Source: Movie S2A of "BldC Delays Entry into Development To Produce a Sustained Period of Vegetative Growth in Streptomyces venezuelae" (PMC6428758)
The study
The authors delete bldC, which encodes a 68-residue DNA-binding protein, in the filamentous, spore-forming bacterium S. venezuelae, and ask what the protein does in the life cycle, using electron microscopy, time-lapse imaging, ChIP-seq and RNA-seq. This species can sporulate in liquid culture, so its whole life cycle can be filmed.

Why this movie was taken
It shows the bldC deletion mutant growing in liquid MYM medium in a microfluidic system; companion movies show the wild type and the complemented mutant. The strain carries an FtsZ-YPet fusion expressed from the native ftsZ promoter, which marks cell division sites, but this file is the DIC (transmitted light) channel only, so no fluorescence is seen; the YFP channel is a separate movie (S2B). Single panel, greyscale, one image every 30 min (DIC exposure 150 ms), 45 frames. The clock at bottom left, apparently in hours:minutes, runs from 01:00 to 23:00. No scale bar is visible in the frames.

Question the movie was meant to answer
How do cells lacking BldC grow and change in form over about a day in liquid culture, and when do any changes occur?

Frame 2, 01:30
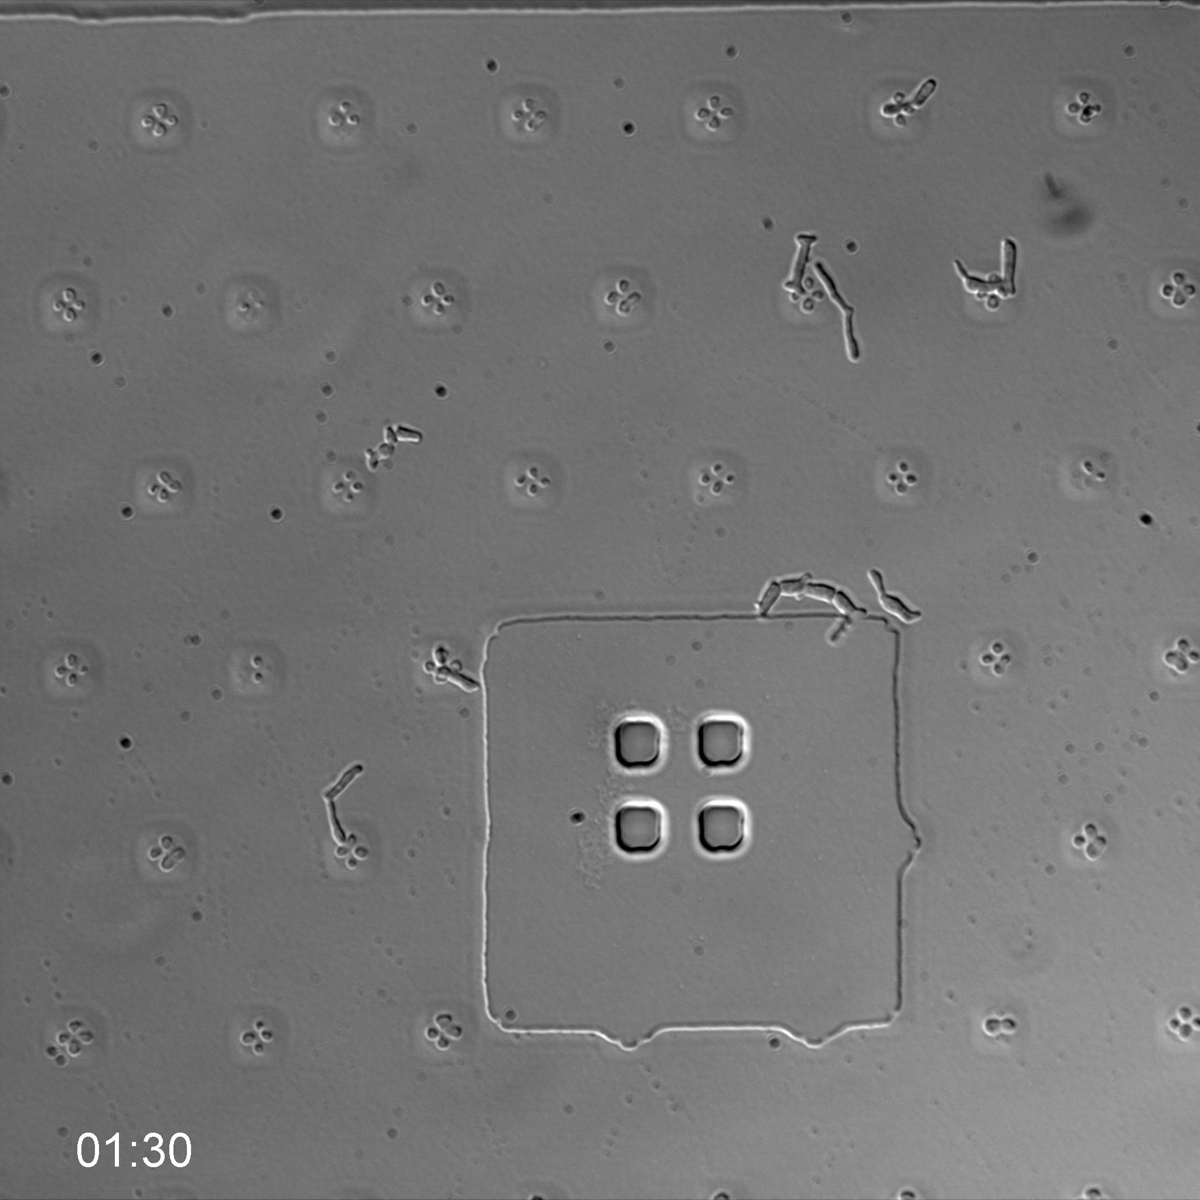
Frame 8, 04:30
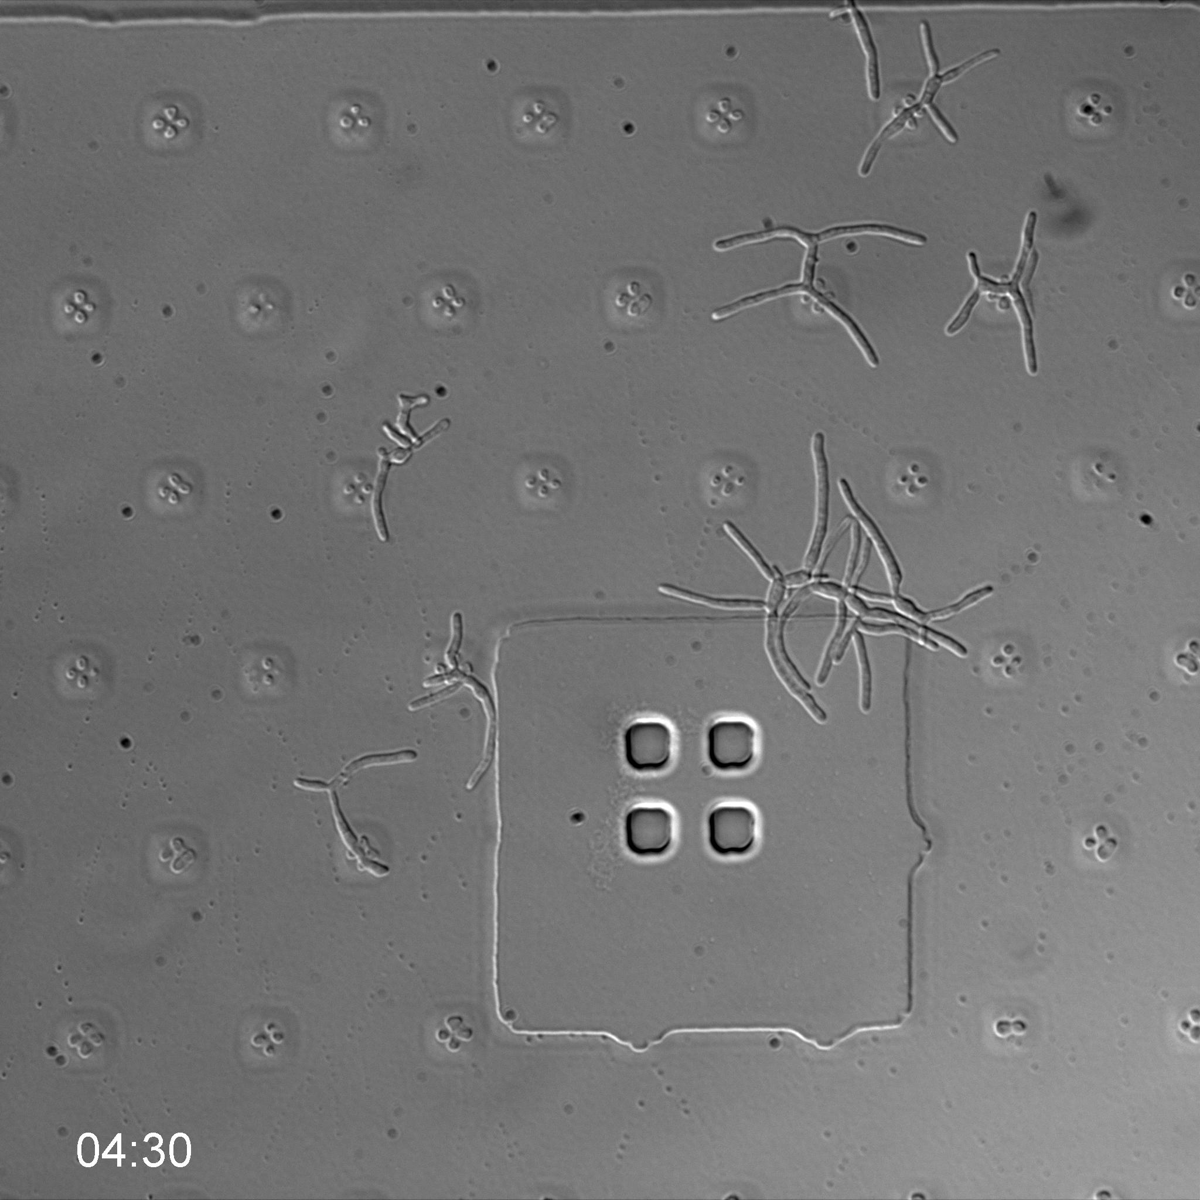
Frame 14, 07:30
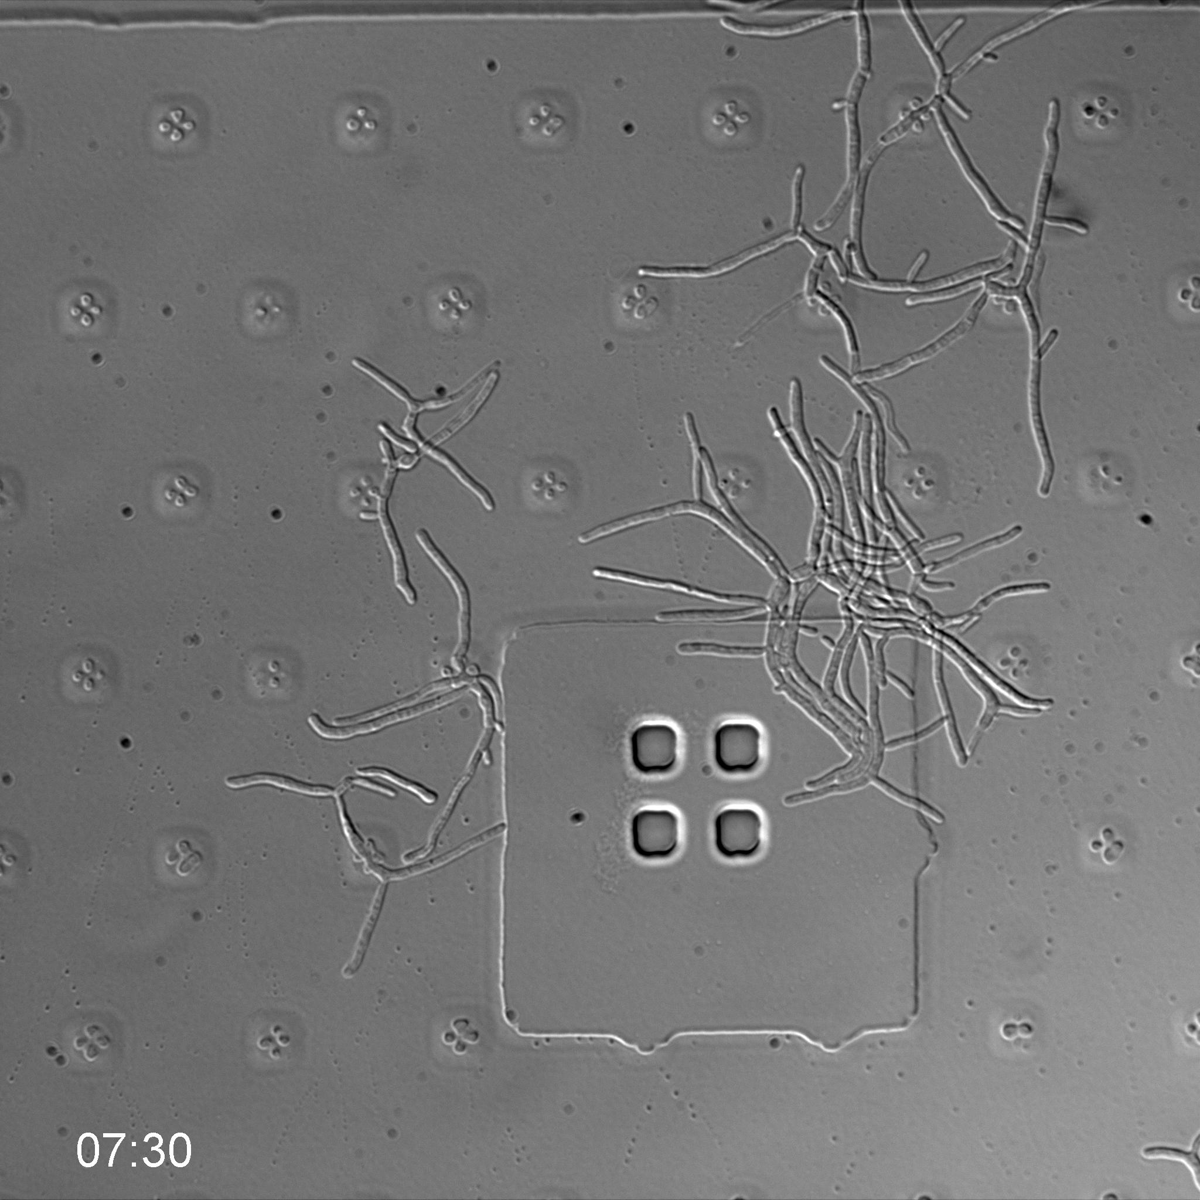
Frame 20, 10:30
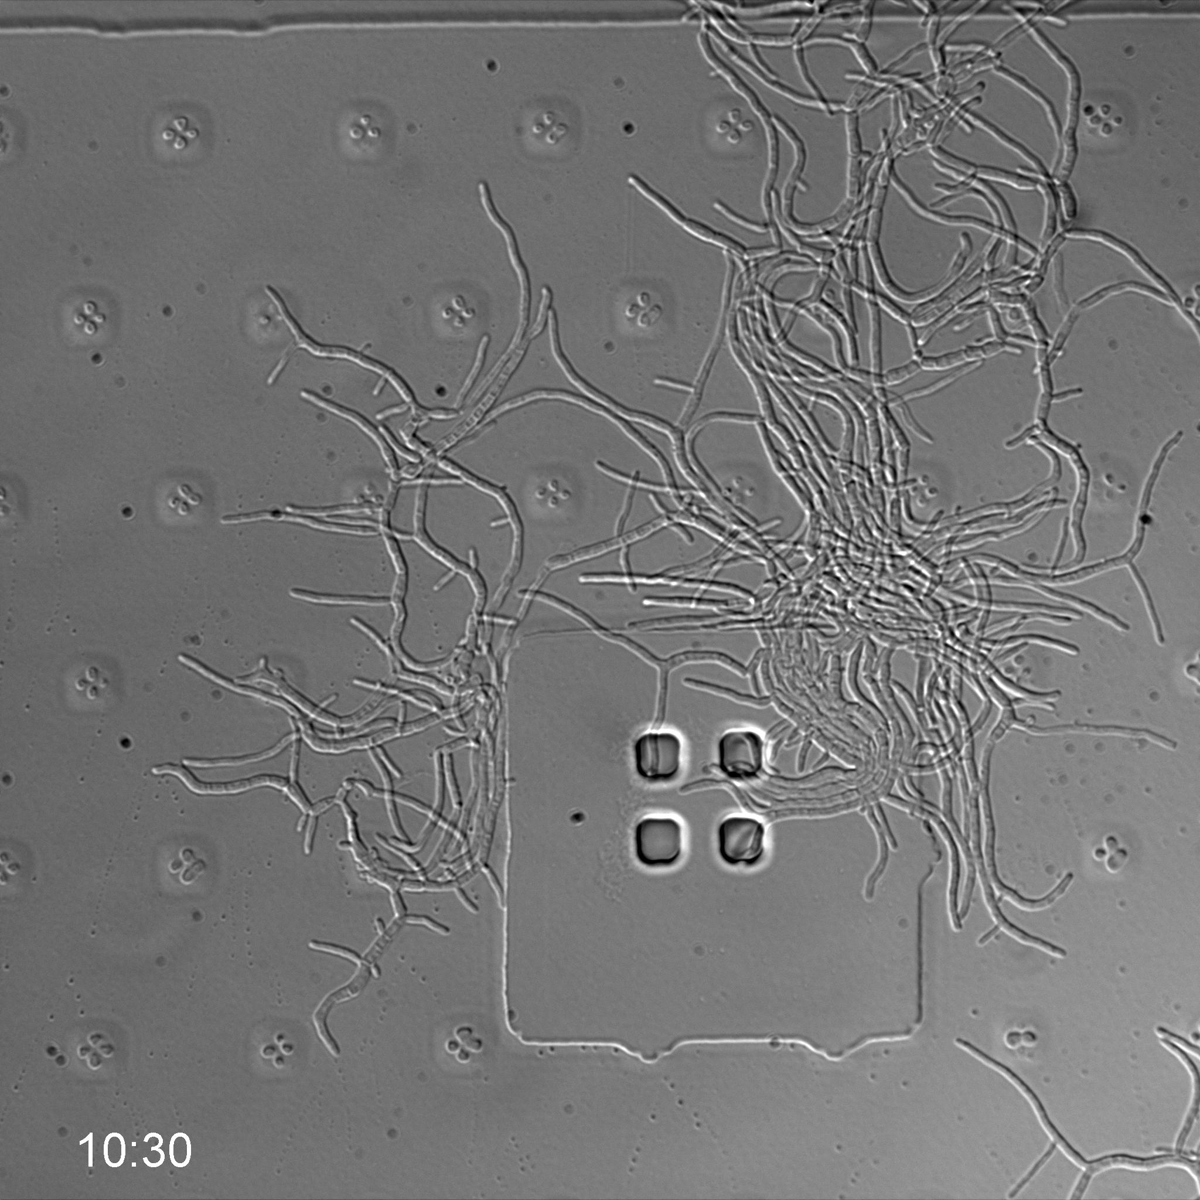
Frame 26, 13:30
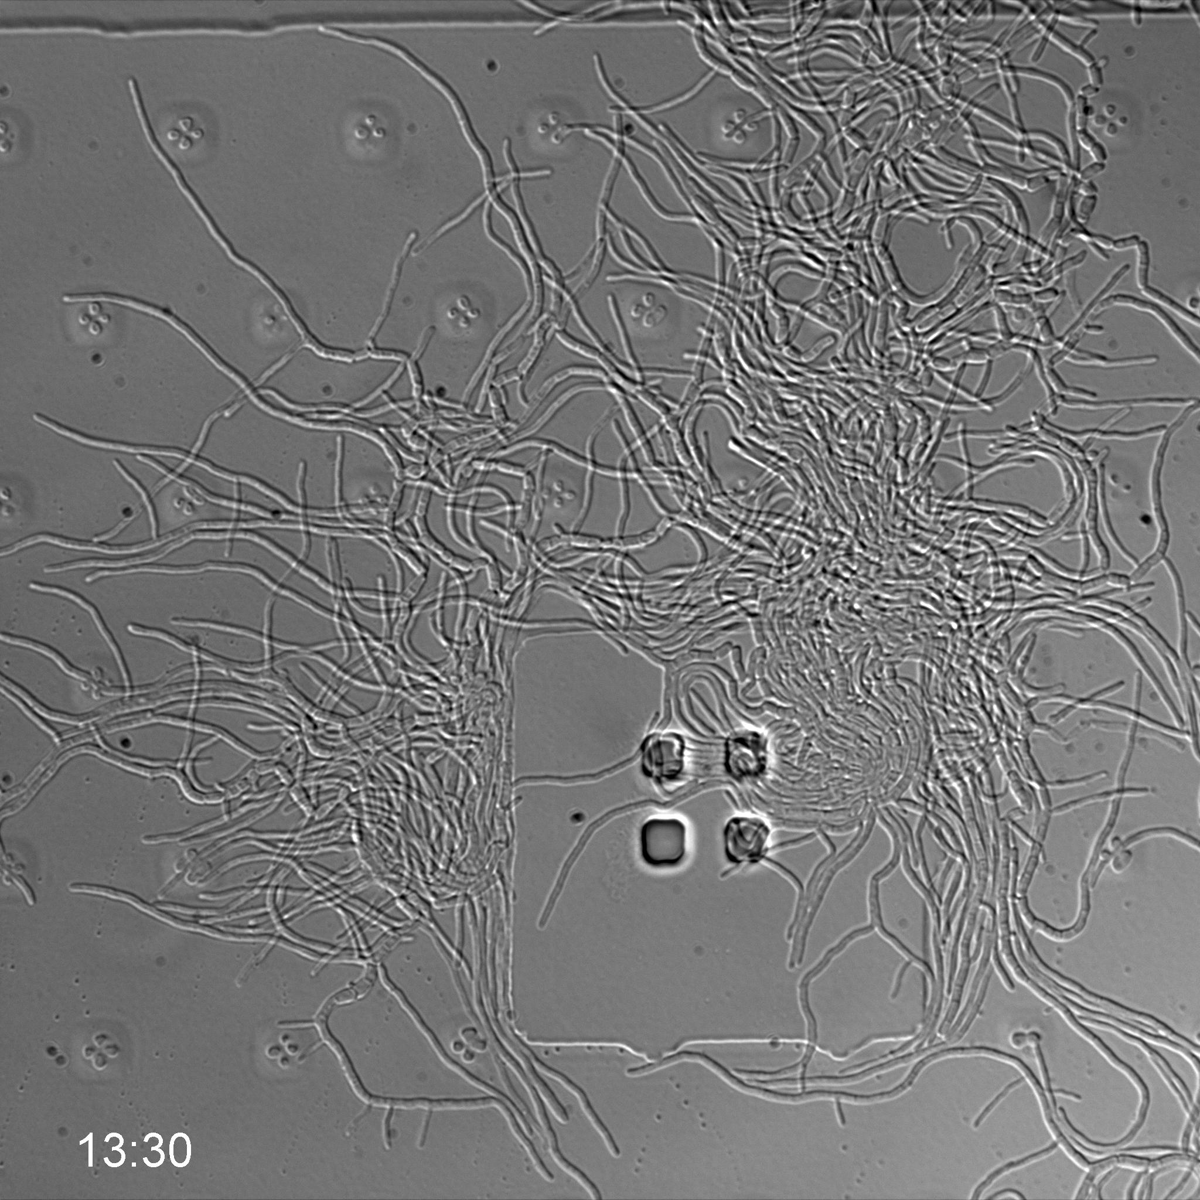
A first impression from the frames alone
Individual hyphae stop growing hours before their siblings and stay straight, unbranched and high in contrast. Frames: the longer hypha extends steadily to about 06:00, then keeps nearly the same length while neighbouring tips pass it and branch. This puts its arrest earlier than the 07:30 in my notes. The shorter one also nearly stops by 08:30. Both look sharper and higher in contrast than neighbours and show no obvious side branches until they are buried around 11:30-12:00. Inference: without BldC, single hyphae may exit growth stochastically, perhaps after complete early septation. Tip polarisome loss, or a tip trapped on the step of the square, could look the same. High contrast could mean denser cytoplasm or only a raised position.

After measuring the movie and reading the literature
Single bacterial filaments collapse beside growing siblings
In one mutant field, a few filaments abruptly stopped growing, narrowed and became sharper in contrast while their neighbours grew on; this looks more like loss of turgor or death of single compartments than early spore formation, but no test of viability exists.

What cannot be tested comes first: these movies contain no viability dye and one field per strain, so neither death nor a role for BldC is shown.

The first reader saw two straight hyphae in the bldC mutant stop growing long before their siblings. Both do. The longer one lengthened by about 25 px per half hour until 06:00, was 13 px shorter at 06:30 and grew no more; the shorter one stopped between 07:30 and 08:00. A branch just below kept growing and forked.

The paired fluorescence movie tests the proposed cause. Early entry into sporulation predicts a ladder of FtsZ rings. Instead the long hypha lost most of its ring contrast in the interval when it stopped, while it narrowed and its DIC contrast rose by nearly half. A neighbouring hypha did not change between those frames, so focus is not the reason. The short hypha brightened, then lost ring contrast and became sharply refractile up to a clear boundary.

Two more hyphae in the field became thin and sharp, and a fifth stopped tip is weaker. One of them, at the left, later spilled granular material and left a dark, pale-walled ghost. That is the best clue that the state leads to death. The four measured hyphae are not uniform: all narrowed, two retracted, two lost rings, one was seen to rupture. The left hypha had almost stopped before its contrast rose, and the right one crept on slightly. I therefore hold collapse or death of single compartments as likely, about 70%, with a living but tip-arrested hypha as the main rival.

On overlays two frames apart, 4 of about 26 free tips stood still in the mutant, 0 of about 20 in wild type and 0 of about 40 in the complemented strain. These counts were made by eye, in windows picked after the events were known. A wild-type tip elsewhere in its movie did stop, without any change of contrast. Three of the mutant events fall near 06:30-07:00, so a local stress in that chamber could explain the difference.

The paper reports early Z-ladders in the mutant with spores only at 21 h, and prints this field in Fig. 3B, but does not mention arrested or collapsing hyphae. Compartment-limited lysis in S. venezuelae, and colonies that stop but stay phase dark under lysozyme, are already known (PMC5680176). What is left is a small new case: FtsZ rings fading as a hypha collapses, seen in two hyphae of one field. Membrane dye and blind tip counts over many fields would decide the rest.

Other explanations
1) Early exit into sporulation, about 8%: against, in A and B rings fade instead of forming a ladder and no septation is seen before burial; for, the mutant makes Z-ladders early. Later fate is hidden.
2) Living hypha that lost its tip machinery, about 15%: explains arrest, and fits retained YFP and slow creep of R; does not explain narrowing, retraction and ring loss in A. A wild-type tip that stopped kept its normal look.
3) Trapping on the chamber step or raised focus, about 5%: B lies along the step and D is beside a post; R and L are not at the step, and N is unchanged in the same frames.
4) Remainder, about 2%: other.
Trigger, separate from the above: a local chamber or handling stress is open, since A, R and L change near 06:30-07:00; the switch to spent medium is described at 3 h, and B is later. BldC as cause: cannot tell.

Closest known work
Nearest: PMC5680176 (opened by keyword): in S. venezuelae in microfluidic chambers, wild-type lysis is limited to small compartments by cross-walls, and some ftsZ-mutant colonies under low lysozyme stopped as if turgor was lost but stayed phase dark. Same: compartment-limited events with surviving neighbours, and a non-lysed stopped state. Left as new: the bldC mutant, no added lysozyme, and FtsZ-YPet followed through the event, with ring contrast lost in 2 of 4 hyphae. PMC8748795 (opened by keyword): frequent lysis in sepX mutant with FtsZ-YPet; there cross-walls are lacking. PMC4990651 (opened by keyword): early death-like permeability in about 1 um segments of S. coelicolor, by dyes. PMC10066040 (opened by keyword): contractile injection systems linked to partly lysed and ghost hyphae in S. coelicolor; not tested here. PMC10020575 and PMC4530454: search results only.

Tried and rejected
Automated detection of high-contrast hyphae failed: it fired on chamber edges, bundles and ordinary hyphae, so it gives neither a count nor a negative; replaced by two-frame growth overlays counted by eye. A possible dead branch in the complemented movie was a branch growing past a pre-existing speck. Frames 16-17 have a focus change and are not used as evidence. An independent replicate, a viability dye and the fate after frame 24 cannot be tested with these files. Colonies with much dimmer FtsZ-YPet in the mutant field were noted, not pursued; D belongs to one of them.

